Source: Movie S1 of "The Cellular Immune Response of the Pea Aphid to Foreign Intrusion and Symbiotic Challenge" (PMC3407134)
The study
The authors describe the cell types found in the hemolymph (insect blood) of adult pea aphids, Acyrthosiphon pisum, by light and electron microscopy, and test what these cells do, including how they respond to foreign material and to bacterial symbionts.

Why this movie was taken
It belongs to the hemolymph-clotting tests. For these, hemolymph was collected from cut legs, diluted 1:10 in Schneider's insect medium or left undiluted; diluted drops were put under a coverslip and followed for up to 30 min. The movie appears to show such a drop, but its exact preparation is not stated. The view is grey-scale and looks like differential interference contrast (DIC), with no evident fluorescent marker. The aphid line is not stated for this movie; most cell descriptions used clone LL01, which has no secondary symbionts. The first cell shown is a spherulocyte, a large cell type containing globular inclusions called spherules. Single panel; first and last frames show different fields, so clips may be joined. Scale bar 10 µm; no clock, frame interval not stated.

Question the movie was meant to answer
What happens, if anything, to the cells and material in aphid hemolymph after it is collected?

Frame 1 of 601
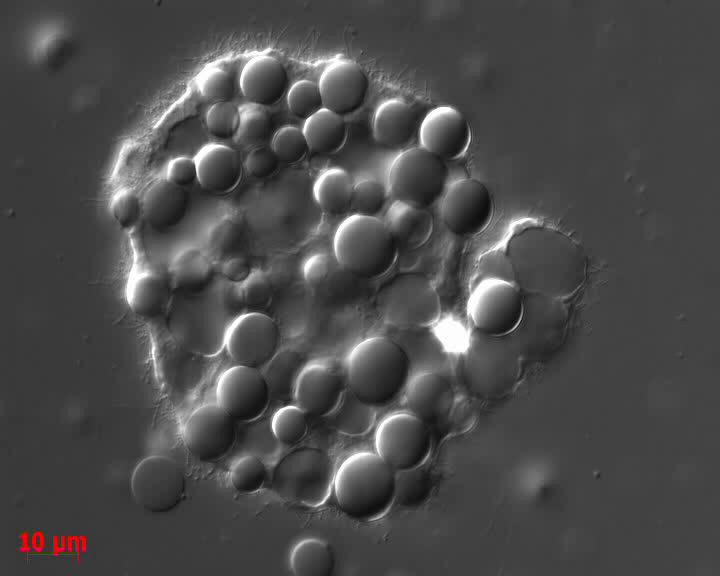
Pea aphid hemolymph is open-circulating blood: plasma carrying hemocytes that can phagocytose, encapsulate or secrete. In many other insects, wounding makes hemocytes degranulate and plasma proteins cross-link into a clot that seals the cut and traps microbes. Aphids lack several immune genes common in other insects (PMC2872881), so how their blood responds once it leaves the body is an open question. The movie tests whether cells release their contents, aggregate or gel the surrounding fluid.

The main cell is a spherulocyte roughly 75–85 µm across, and over 90 µm with the lobe or smaller cell attached at one side. It is packed with smooth spherules up to about 12 µm wide. Their strong DIC relief means that their refractive index differs from the cytoplasm's, as expected of concentrated stored material, though contrast alone cannot identify it. Some compartments look flat, especially in the lobe; these may be swollen or emptied spherules, or vacuoles. The cell has probably flattened, and fine hair-like projections fringe its margin, probably filopodia or retraction fibres gripping the glass.

Most spherules remain within the cell outline, but two similar spheres lie free beside it, so some may already have escaped, by secretion or through damage during bleeding or mounting. The surrounding fluid shows no obvious fibres or clot yet.

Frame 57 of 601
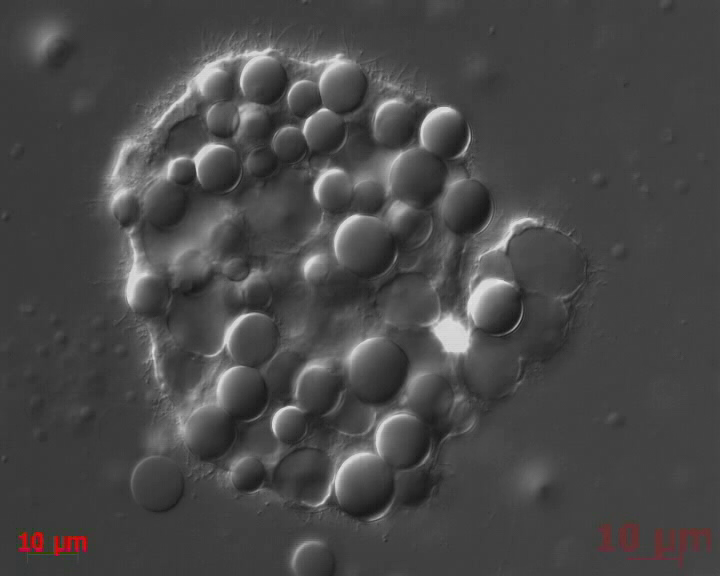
The spherulocyte holds its contents through this interval, in fluid that is still liquid. Its spherules keep their size, position and relief, the fringe of fine projections stays attached with only slight wavering of some tips, and the attached lobe neither swells nor empties. No spherule crosses the margin, and the two free spheres stay intact beside the cell. Beyond the fringe, tiny free specks wander by about 1–3 µm and pass in and out of focus, as Brownian motion in ungelled fluid would make them. Released spherules, if that is what the free spheres are, therefore do not dissolve at once or set off gelling around them. The spherules do not shift relative to one another, so there is no visible sign of cytoplasmic flow or contraction. Because the frame interval is unknown, this could cover only a brief moment; it does not rule out slower release.

The slight fading of the cell and the small granules now scattered around it are not degranulation: a second, faint scale bar shows that the next clip is dissolving in, and those granules probably belong to that field.

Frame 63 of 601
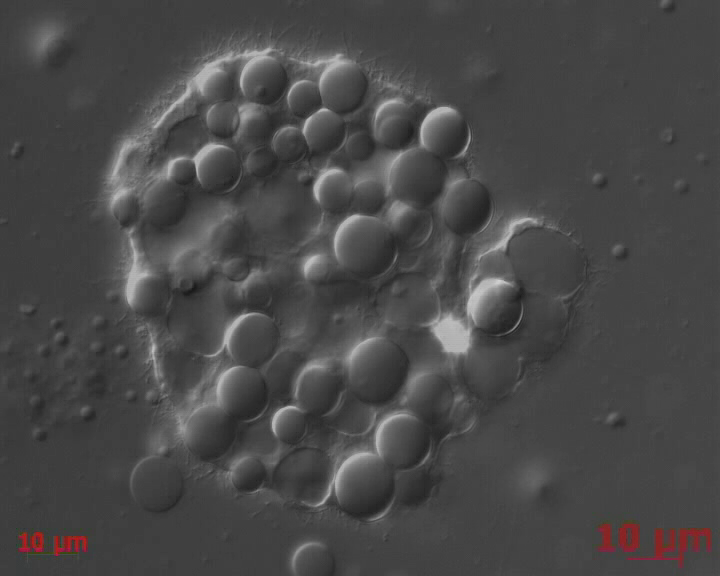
The spherulocyte shows no response of its own over these few frames: every spherule, the attached lobe, the marginal projections and the two free spheres keep their outlines. The new dots and discs that seem to form inside spherules, such as the dimple in one near the upper margin and the extra rounded body between its neighbours, are not contents condensing or spherules budding. They sharpen in step with the second scale bar while the cell dims, so they belong to the incoming clip, as suggested before.

That next field apparently holds many small particles, mostly about 2–3 µm by its own scale bar, with a loose group beside the spherulocyte's fading outline. They could be granules or small spherules shed by hemocytes, cell debris or bacteria; DIC alone cannot say. Their motion will be informative: free jiggling would indicate fluid plasma, whereas particles held in place could point to a gel or to attachment to the glass.

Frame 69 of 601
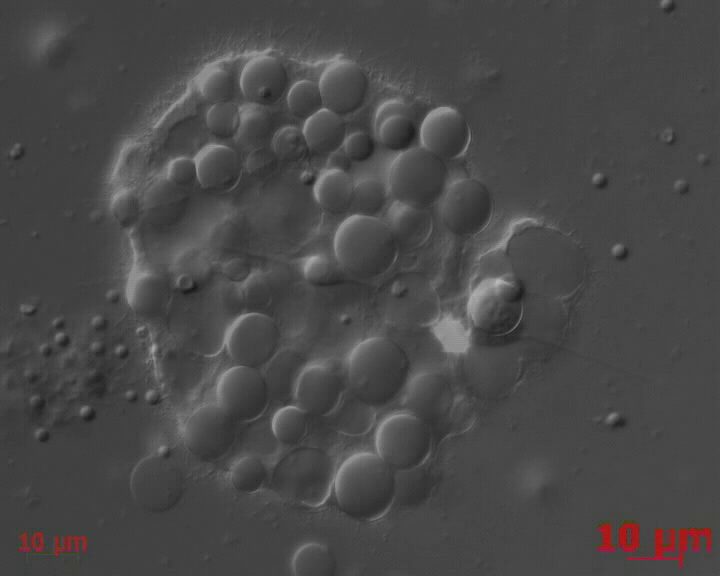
The spherulocyte still shows no release or rupture: its spherules and the two free spheres keep their outlines while they dim together, so this is still the dissolve and not loss of contents.

The incoming field now reads better. Besides the 2–3 µm particles it holds discs of about 5–6 µm, which could be small spherules or small hemocytes. Faint, nearly straight lines have also appeared, one within the fading spherulocyte and one running outward from beside its attached lobe, where a lumpy, refractile body is emerging. The lines could be long cell processes or an extracellular strand, which would matter for clotting, but a mark on the glass is also possible. They sharpen with the new clip, so they are not growth from the spherulocyte.

Most particles hold position while a few in the loose group shift slightly, by less than their own width. So brief an overlap cannot separate fluid plasma from a gel or from attachment to the glass.

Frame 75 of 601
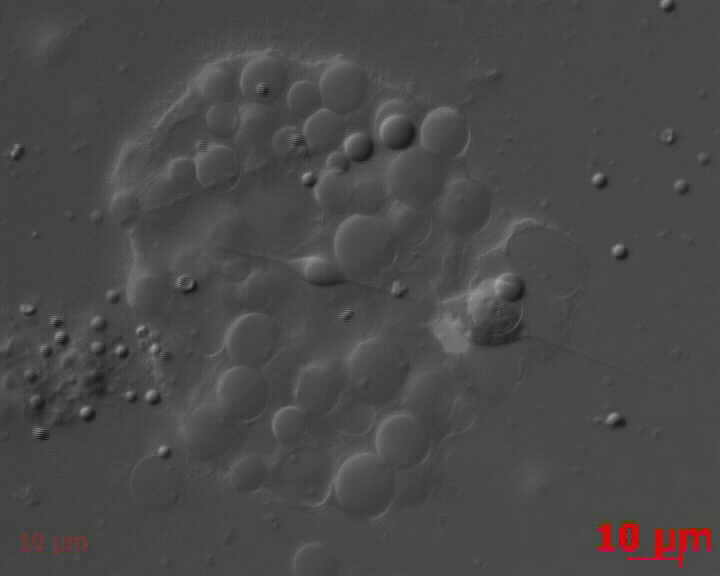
The incoming field now shows that this hemolymph holds hemocytes with long processes. One line noted earlier is no scratch: it tapers into both ends of a spindle-shaped body about 11 µm long, so it is a hemocyte's own extensions, spanning roughly 35 µm in all. The second line leaves the lumpy, refractile body, probably another hemocyte. Such processes probably rest on actin or microtubules and serve in gripping and exploring a surface, but nothing here shows them growing, and DIC cannot rule out an extracellular strand in the second case. Naming the cell type would be a guess.

The small particles behave in two ways. Several around the spindle cell and in the loose group jitter by less than their width, and the interlaced video combs their edges; others further away stay sharp and still. Some fluid therefore remains ungelled, while the still particles are probably stuck to glass. The spherulocyte fades uniformly with its clip, without visible release.

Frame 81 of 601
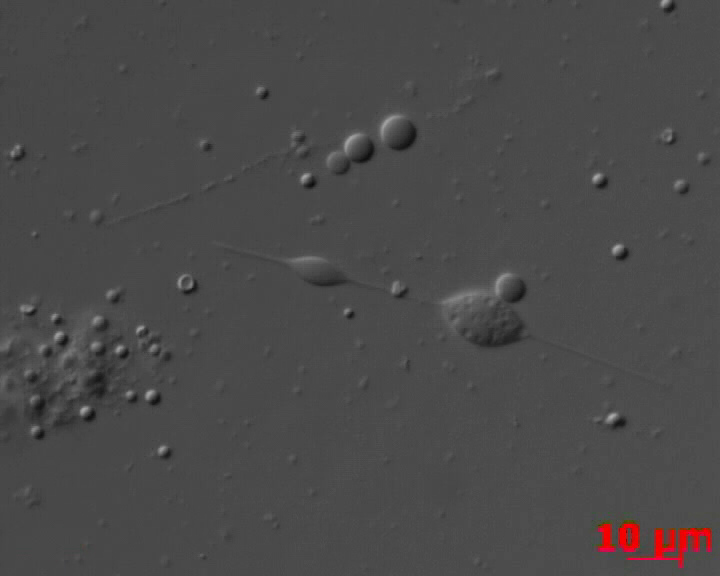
The spherulocyte's clip has ended, so this hemolymph can be read alone, and it now raises the possibility of an extracellular strand. A granular hemocyte about 15 µm long, with a smooth sphere of nearly 6 µm against it, sends a thin process from each end. The smooth spindle lies on that same line, and its process runs past a particle almost to the granular cell's tip. The earlier 35 µm estimate therefore probably covers only part of a roughly 85 µm line, and the spindle may be a second cell or a swelling on a shared thread.

A separate beaded strand runs for about 40 µm toward a row of three free spheres, with faint material beyond them on the same line. It could be coagulated plasma or secreted material, or a fragmented cell process; DIC cannot decide. The strands and most spheres hold position while some small particles still shift slightly, so any gelling is at most local.

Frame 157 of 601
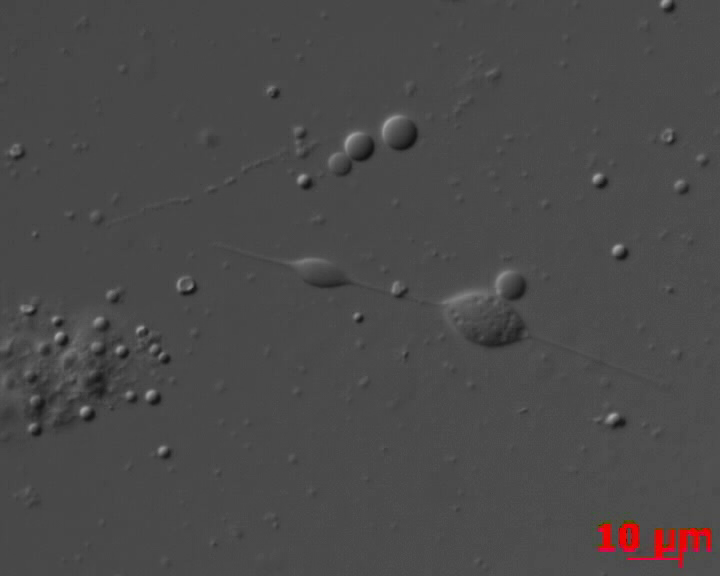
The fluid around these hemocytes is still liquid: free particles about 2 µm wide wander through it. One below the spindle body and one beyond the beaded strand each drift roughly 2–3 µm from where they began, with reversals on the way, and a third near the strand blurs as it leaves the focal plane. Such largely undirected movement is best explained by Brownian motion and argues against a general gel here. Neighbouring particles that stay put are therefore probably stuck to the glass or to local material.

The beaded strand stays in place but flexes slightly, and the faint material beyond the three spheres looks looser. A flexible, tethered thread fits this, whether coagulum or cell remnant; neither thickens nor recruits particles. The spindle body and granular hemocyte remain joined along one line, with less than 1 µm of drift. The granular cell's fine texture varies, possibly from granules jostling inside it, but it releases nothing visible, and the free spheres stay intact.

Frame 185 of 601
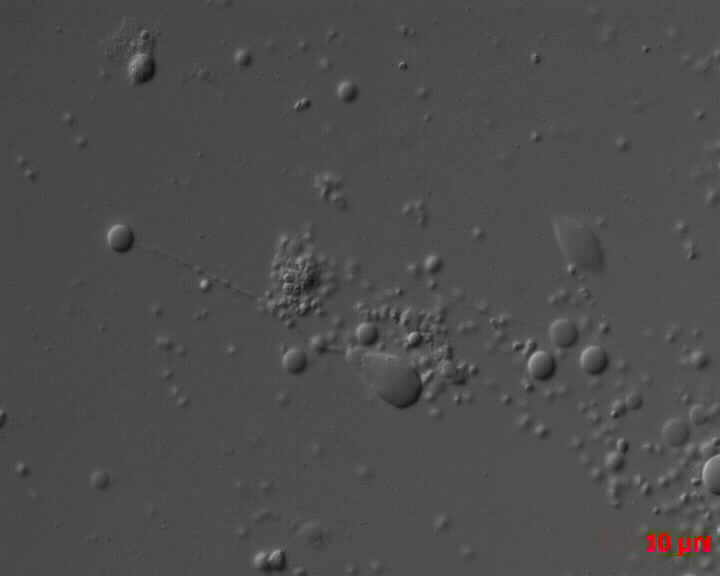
The hemolymph in this third field holds granules in clumps and a loose band rather than evenly dispersed, so something may be holding material together locally. The change itself is another dissolve: the granular hemocyte fades along with its neighbours and does not degranulate.

A beaded thread links one smooth sphere to a compact cluster of granules. Its resemblance to the earlier beaded strand shows that such threads recur, and it supports tethering of released material, though a stretched cell process would look similar. The clusters could be the contents of ruptured or degranulated hemocytes, or granules caught in a sticky, weakly refractile coagulum; their formation is not seen. Two smooth, tapered bodies, one with granules along its edge, are probably flattened hemocytes, and the larger free spheres resemble spherules.

The clusters, thread and large spheres hold position, while a few small particles in the band shift slightly. Any cohesion therefore looks local, and fluid apparently remains between the clumps.

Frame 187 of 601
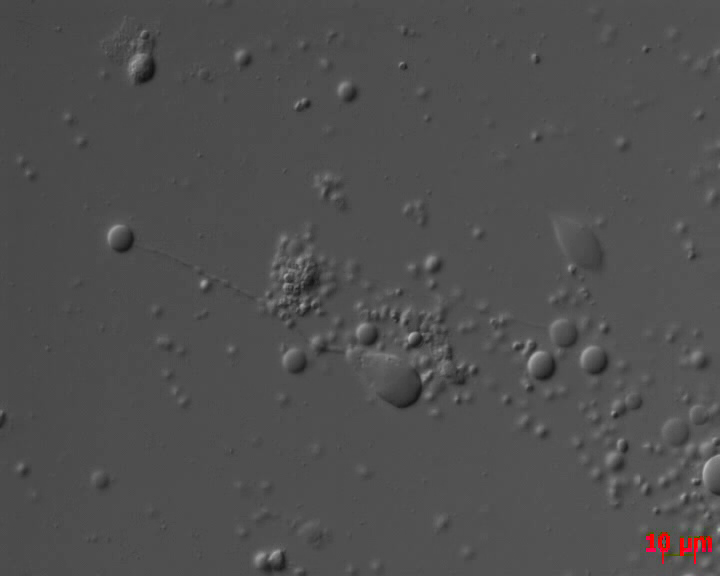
The hemolymph does not visibly change over these two frames: the granule clusters, free spheres and flattened hemocytes keep their positions and outlines, and nothing is released or recruited. The previous clip has almost finished dissolving out, so small gains in contrast are not a cell response.

The clearer view does strengthen the case for tethering. A second, fainter thread, roughly 15 µm long, runs from one of the three grouped spheres to a small clump of granules, much as the beaded thread joins the isolated sphere to the compact cluster. These spheres are about 9 µm across, within the size range of the spherules inside the first spherulocyte, so they are plausibly released spherules. The threads could be strands of sticky secreted or coagulated material, or membrane drawn out as a cell broke up; neither is seen forming. Too little time has passed to tell whether the smaller particles are free or held.

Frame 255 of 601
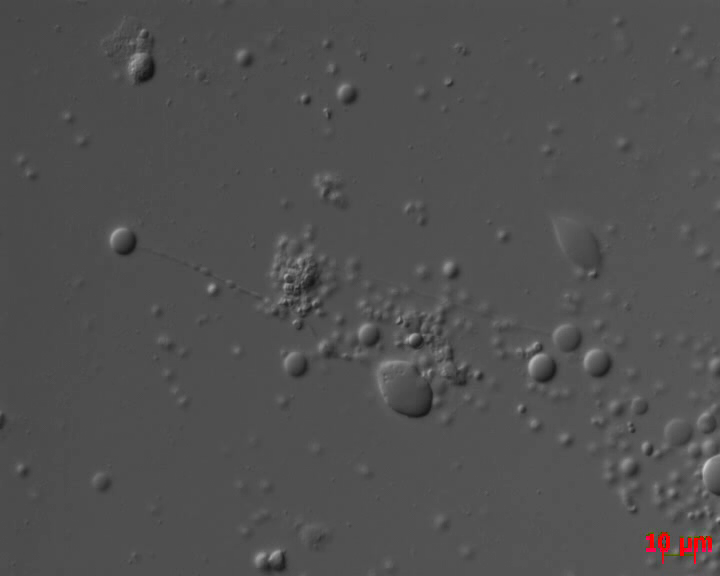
One smooth, tapered body lets go at its narrow end and rounds up, while the fluid flows past material that stays anchored. Its point withdraws gradually from the neighbouring granule string by roughly 10 µm. Its blunt end moves about 4 µm the same way, so the whole body shortens and shifts downstream, ending as a blunt oval that still carries granules at its edge. A hemocyte losing adhesion at one end would do this, but so would an elastic or viscous droplet recoiling; the match with the flow direction suggests that drag helped. With no visible nucleus, calling it a hemocyte is less secure. The other tapered body keeps its point.

Many free particles drift steadily in the same general direction, one by about 14 µm, so this is flow rather than Brownian motion alone. The compact cluster, the threaded sphere and the three grouped spheres move by about 1 µm or so. Cohesion or adhesion is therefore local, within liquid hemolymph. The fainter thread can now be followed past its granule clump for roughly 55 µm, back toward the compact cluster, so my 15 µm estimate was too short; both threads seem to lead to that cluster. No spheres burst, and no general clot forms.

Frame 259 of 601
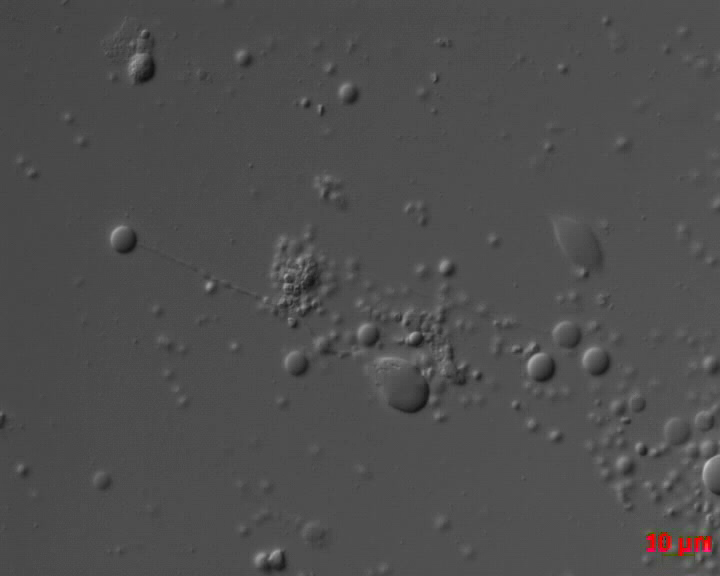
The hemolymph gives no new response here, and the rounded body has not been drawn out again. As the dissolve begins the clip jumps back in time: the body, the spheres and the drifting particles all return to the arrangement they had part-way through the preceding recoil. The longer, fainter taper and the particles' apparent backward movement are therefore a repeat, and show neither a reversed flow nor a hemocyte re-spreading.

The blunt oval seen just before the jump is the latest real state of this body, so the movie cannot say whether it would have stayed rounded, and the shape still does not decide between cell and droplet. Up to that point the compact cluster, the threaded sphere and the three grouped spheres had held within about 1 µm or so while fluid carried free particles past them, so local anchoring persists. The particle that now overlies the beaded thread has also stepped back to an earlier place, so its position is no sign of capture.

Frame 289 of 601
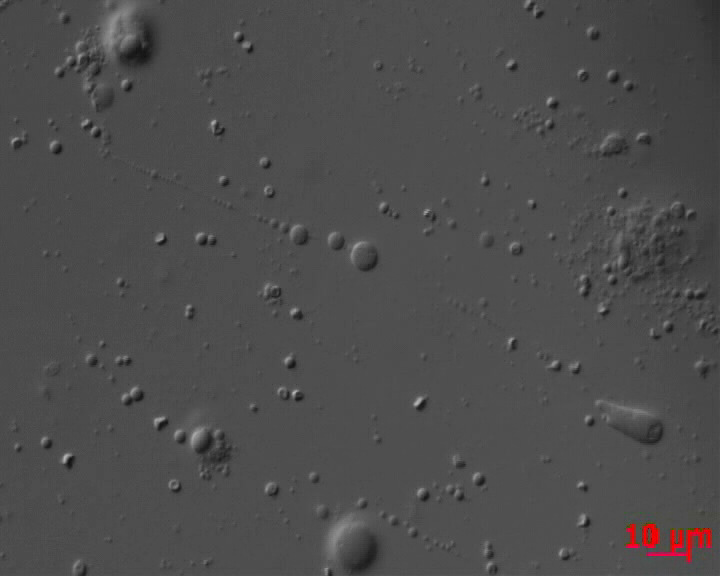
The change here is another dissolve: the recoiling body, granule cluster and spheres of the last field fade with their clip without visibly bursting or dispersing. The new field shows hemolymph material in strings again. A beaded thread nearly 50 µm long runs from beside a granule cluster and an out-of-focus rounded body to a row of three smooth spheres, and fainter rows of granules lie elsewhere, one leading toward the narrow end of a tapered body. These strings run roughly parallel, so flow or shear during mounting may have drawn out sticky secreted material, coagulum or membrane; a gel setting throughout the drop would not obviously align them.

The tapered body, about 16 µm long, has an outlined inclusion at its blunt end, perhaps a nucleus or vacuole, which makes a hemocyte somewhat likelier than a plain droplet. A diffuse granular patch nearly 30 µm wide could be a spread or ruptured hemocyte, though no release is seen. Main structures hold position while a few small particles shift slightly, so local attachment still fits best.

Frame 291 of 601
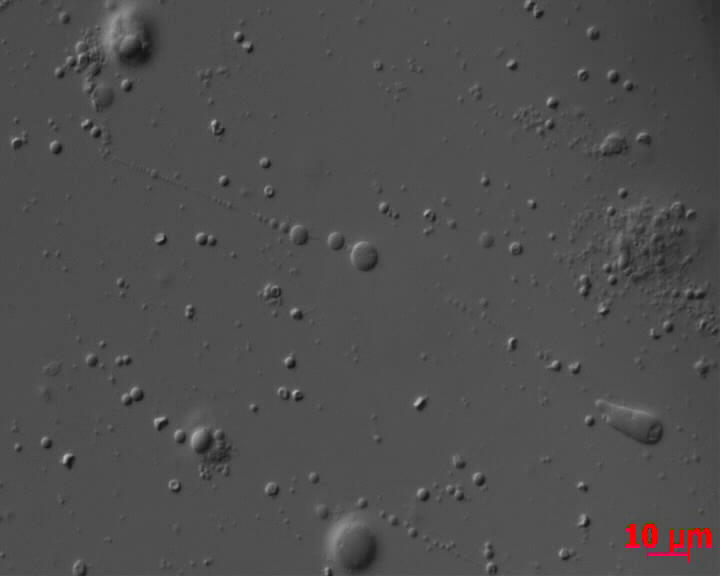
The hemolymph shows no new cell response over these two frames, so nothing is bursting, spreading or joining a clot. The tapered body keeps its shape and its outlined inclusion, the beaded thread still runs unbroken to its row of smooth spheres, and the diffuse granular patch neither loses nor gains granules.

The only real motion is in small particles. Two irregular, refractile ones in the row leading toward the tapered body's narrow end change their appearance but stay within a fraction of their width of where they were, as if rocking or tumbling in place. Brownian motion of particles held loosely by a thread or a sticky contact would look like this, and it implies liquid around them; free particles observed this briefly could look the same. Some faint specks and a pale ring elsewhere also become slightly clearer, probably by small movements through the focal plane. The interval is too short to test whether the strings are growing or merely persisting.

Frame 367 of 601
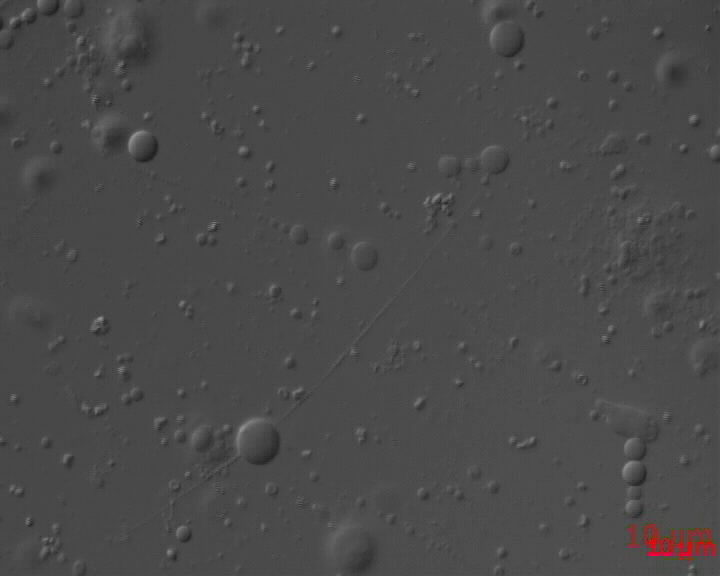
The tapered body is slowly reshaping while staying moored. Its narrow half broadens, its blunt end flattens and draws in slightly, and several rounded inclusions now show there where one outlined inclusion stood out. That weakens my suggestion of a nucleus; vacuoles or engulfed granules fit better. A particle beside the narrow end creeps about 2 µm until it touches. A hemocyte changing its grip could do this, but so could a soft droplet under tension or slow flow.

That flow is visible: several free particles drift about 4–10 µm, mostly the same way, while the beaded thread, its spheres and the diffuse patch hold. One sphere about 3 µm wide drifts some 8 µm past a pair of granules and comes to lie beside another pair in a loose row. Contact alone does not show capture.

The spheres then seen beneath the body are not expelled from it; they fade in with the next clip. In that hemolymph a straight strand, roughly 75–80 µm long, joins a large sphere to a granule cluster and apparently continues beyond the sphere. It looks taut, as a stretched coagulum or membrane tether would. Combed edges on many small particles indicate motion, so no general gel surrounds it.

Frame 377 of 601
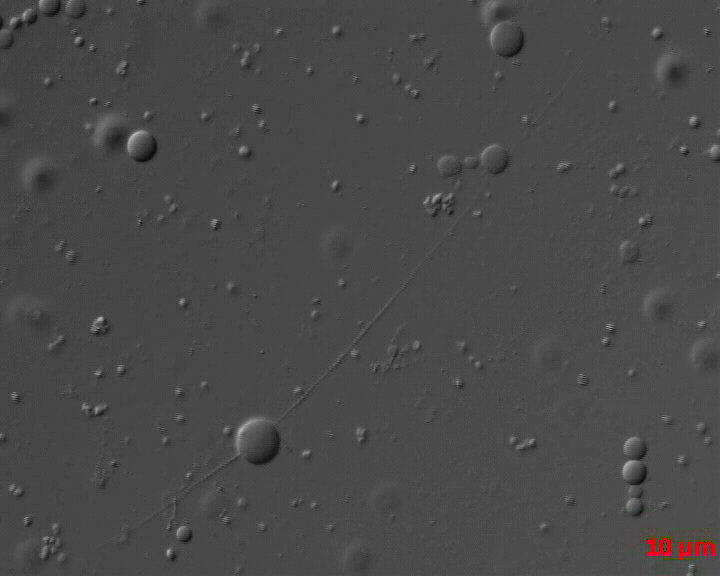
This hemolymph holds one long strand with loosely moving particles around it, which points to a local thread and not a general gel. As the previous clip finishes fading, taking the tapered body and granular patch with it, the strand can be followed through or past the large sphere to a frayed far end, where a side thread runs toward a small sphere. A faint, nearly collinear segment lies beyond the three linked spheres; if it is continuous, the thread is more than twice the stretch I measured. That makes one drawn-out cell process less likely, and coagulum or secreted material pulled into a fibre more likely, though membrane remains possible.

The strand stays straight and its spheres remain round and intact. Many isolated granules, and the end sphere of the row of four, show combed edges while the other three spheres and a nearby V-shaped clump stay sharp. This selective jitter suggests Brownian motion in liquid, with some material held. Nothing visibly joins the strand.

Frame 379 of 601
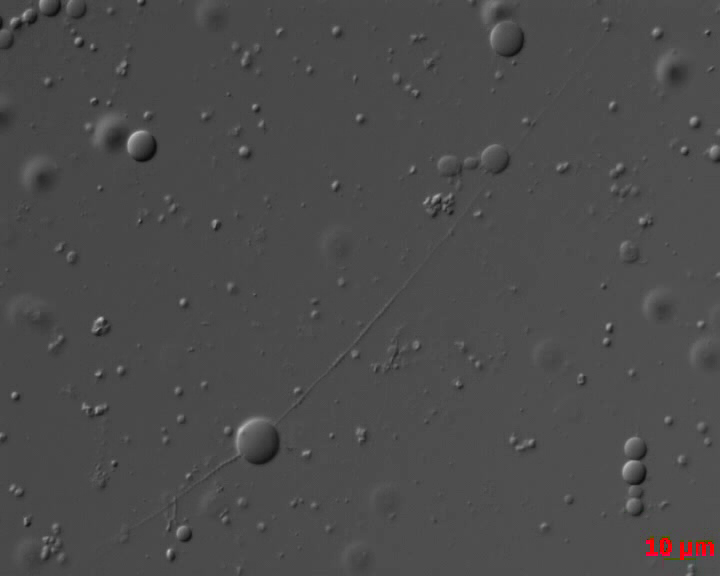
The hemolymph shows no new response over these two frames: the large sphere, linked spheres, row of four and granule clumps neither burst, fuse nor gain particles. The clearer view does strengthen the case for one long thread. The faint segment beyond the three linked spheres can now be followed to a small granule near the edge of the field, still in line with the main strand. If continuous, the whole thread spans roughly 200 µm, of which about 150 µm lies between the large sphere and that granule and the rest runs to the frayed end. That length fits coagulum or secreted material drawn into a fibre better than one cell process. It has not grown; its far part has only become easier to see.

Several isolated granules shift by about half a micrometre, whereas the V-shaped clump stays put, consistent with Brownian motion in liquid around held material. The combed edges have vanished everywhere at once, so they reflect video timing as well as motion; their loss does not mean the fluid has set.

